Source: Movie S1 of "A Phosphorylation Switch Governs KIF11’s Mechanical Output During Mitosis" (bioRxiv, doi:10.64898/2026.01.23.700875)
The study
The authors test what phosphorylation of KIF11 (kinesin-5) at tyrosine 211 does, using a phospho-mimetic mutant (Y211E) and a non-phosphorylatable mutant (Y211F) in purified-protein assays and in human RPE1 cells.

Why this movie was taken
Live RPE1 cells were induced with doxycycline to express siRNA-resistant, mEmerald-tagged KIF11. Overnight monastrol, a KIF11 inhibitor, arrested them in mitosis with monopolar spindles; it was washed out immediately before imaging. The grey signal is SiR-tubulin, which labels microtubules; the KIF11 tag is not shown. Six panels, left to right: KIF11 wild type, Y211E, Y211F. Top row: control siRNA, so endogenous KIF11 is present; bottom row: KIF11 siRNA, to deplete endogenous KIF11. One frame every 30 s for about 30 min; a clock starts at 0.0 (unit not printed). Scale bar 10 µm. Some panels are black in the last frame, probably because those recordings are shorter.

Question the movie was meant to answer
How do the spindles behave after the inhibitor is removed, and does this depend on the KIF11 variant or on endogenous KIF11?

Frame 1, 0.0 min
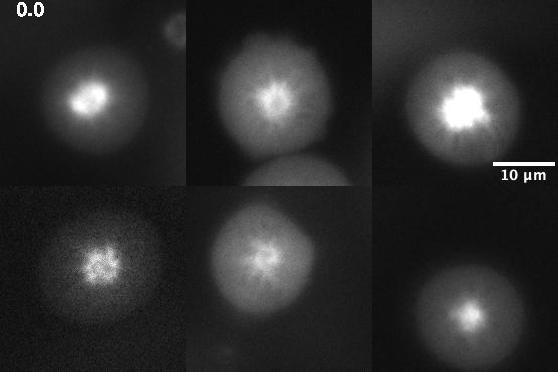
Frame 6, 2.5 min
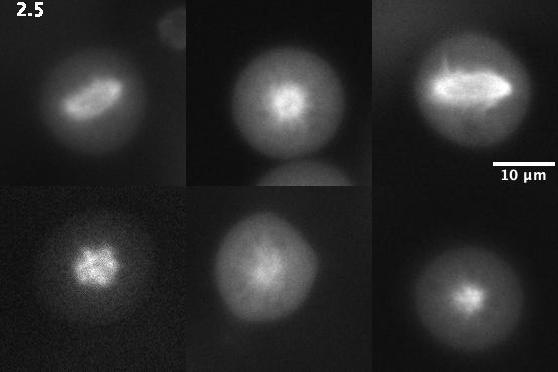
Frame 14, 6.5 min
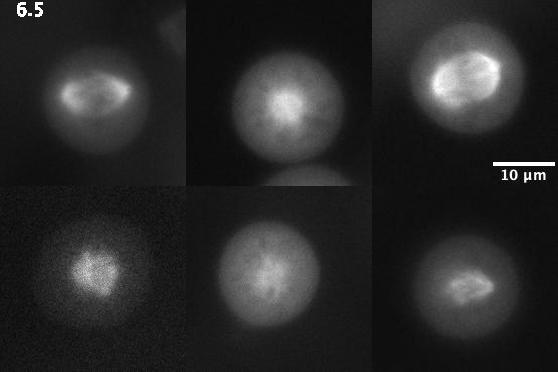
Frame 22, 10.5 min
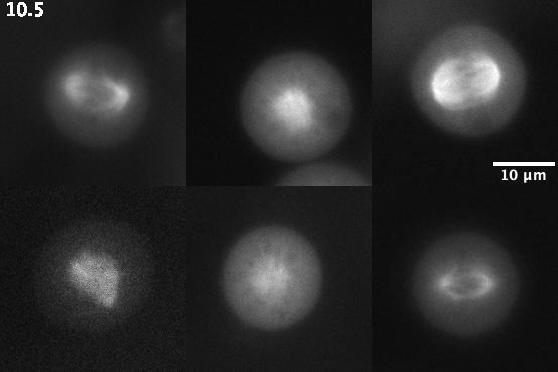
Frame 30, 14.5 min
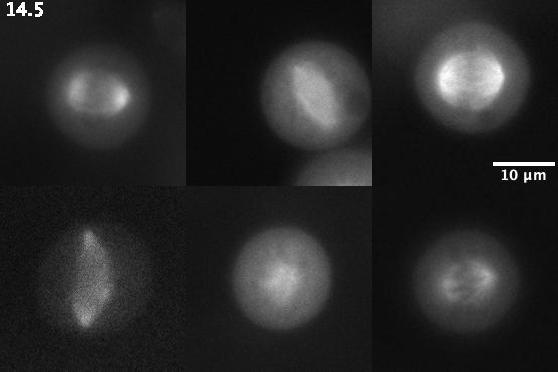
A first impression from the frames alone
Long lag, then pole separation at ordinary speed: Y211E beside endogenous KIF11 may raise a starting threshold rather than slow sliding. Seen: the aster stays unipolar until about 11-12 min, then lengthens at about 1.7 µm/min to about 13 µm by 16 min. The other four spindles reach about 1.5-2 µm/min, with onsets from under 1 to about 8 min. Established: kinesin-5 must crosslink enough antiparallel microtubules to overcome inward force. Inference: if Y211E mainly weakened the motor mix in proportion, sliding should be slower once begun. A late but full-speed start looks more like a switch, such as a critical number of active tetramers or amount of overlap. Drug clearance and cell-to-cell variation are strong alternatives, because the depleted wild-type cell was also late.

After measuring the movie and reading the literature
Mutant spindle starts late, then separates quickly
In one human cell carrying both normal KIF11 and a phosphorylation-mimicking mutant, the spindle looked single-poled for about 11 minutes after drug removal and then opened at about wild-type speed, but some wild-type cells also start late, so one cell cannot show that the mutant caused the delay.

The tests that would settle this, onset and post-onset speed in many cells and a titration of active motor, cannot be run on one movie with one bipolar Y211E cell. What follows is therefore narrow.

When an inhibitor of KIF11 is removed, a single-poled spindle must push its poles apart. The first reader saw the Y211E cell with endogenous KIF11 wait, then separate at normal speed, and suggested a raised starting threshold.

The wait is there, in 1 of 1 bipolar Y211E cell. The spindle stays 7-8 µm across for ten minutes, lengthens from about 11.5 min at every threshold tried, and reaches about 13 µm by 16 min, peaking at 1.5-1.9 µm/min. The two wild-type cells peak at 1.4 and 2.0, so 'ordinary speed' holds against 2 of 2 wild-type cells.

It probably fails against the two Y211F cells. They have 31 frames, the figure plots Y211F once per minute, and stills fit about one minute per frame. The clock probably runs them twice too fast; corrected, they peak near 1 µm/min. One number disagrees: the depleted Y211F average becomes 0.25, slightly below the plotted dots.

Late starting is not special to Y211E. Depleted wild type starts at about 8.5 min, and the wild-type control in Fig 4A is not bipolar at 8 min: 2 of 3 wild-type cells seen are late.

The published averages still suggest a delay. Over 31 Y211E cells the mean is flat for five minutes, then rises at 0.35 µm/min; wild type rises at about 0.4 from the start. In this cell rise over total time is 0.33-0.37 µm/min, near the published 0.39; without the wait it is about 1.2, beyond every plotted Y211E value. I infer that the paper's undefined average velocity includes the wait. Against this, wild type's published 0.74 exceeds the slope of its own mean curve, so cells may leave the curve, or the metric may differ. A simple model favours late onsets with 0.75-1 µm/min, above 0.39-0.5 but below full speed; it ignored drop-out. Some true slowing is likely.

A switch is untested. Separations up to about 2 µm are nearly hidden inside the aster and later speed is exaggerated, so a gradual start could look abrupt. Motor level, overlap and centrosomes were not imaged.

The source plots the plateau but reads the result as slower sliding under load. Searches found no such split for this mutant. The useful outcome is a cheap reanalysis of existing tracks and a likely timing error in the Y211F panels.

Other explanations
1. Ordinary cell variation or drug clearance. For: 2 of 3 WT cells seen start late, and retimed depleted Y211F too. Against as full account: Fig 4B means differ in the first 5 min, though only three experiments. Explains this cell's exact lag: about 55%.
2. Early separation hidden by aster width or z tilt. For: 2 µm blind zone; creeping aspect ratio; depleted WT creeps before accelerating. Against: contrast falls and length rises together only after 11-12 min. Contributes: about 45%.
3. Proportional slowing, the authors' reading ('slower sliding under opposing load'). For: post-lag mean slope 0.35 vs 0.43; moderate slowing fits best; lower single-motor force. Against: flat first 5 min and this cell's speed. Contributes: about 60%; sole cause: about 20%.
4. Y211E as a brake on WT motors. Against: mixed gliding not slowed at 1:1 (paper text). About 5%.
5. Movie timing: Y211F panels about 80% likely mistimed; Y211E panel agrees with Fig 4A at 4-24 min, so its lag is not a clock error.
(Not exclusive.)

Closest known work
Nearest: PMC12871612, the source preprint (opened by DOI). Same: these cells, the plateau in Fig 4B. Left as new: splitting wait from speed in one cell, and the inference that the average velocity includes the wait.
PMC9393730 (opened at keyword passages): RPE1 with SiR-tubulin, spindle length against time; Eg5 inhibition blocks prophase separation. No washout, KIF11 mutant or onset/speed split in the passages read.
PMC8456603 (opened at keyword passages): neck-linker variants of yeast kinesin-5 Cin8; no washout lag in the passages read.
PMC5442317 and PMC5509784 (abstracts only): force balance against kinesin-5; spindle formation with little Eg5.
Seven searches found no onset/speed split for Y211 mutants; the earlier Src-Eg5 paper (source ref 13) was not found, so not checked.

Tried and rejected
Changing the threshold did not move the Y211E onset. Mask fragmentation spoils WT lengths after bipolarity, so only rising phases were used. Bleaching or saturation as the cause of the lag: rejected (integrated signal steady, no saturation). Figure-to-movie correlation was impossible (figure not in the sandbox); matched by eye. The Fig 4A WT control cell could not be matched to the movie's and appears different (inference). Y211F as a fast comparator rejected because of the clock. Full-speed start for the whole Y211E group: not favoured by the model.

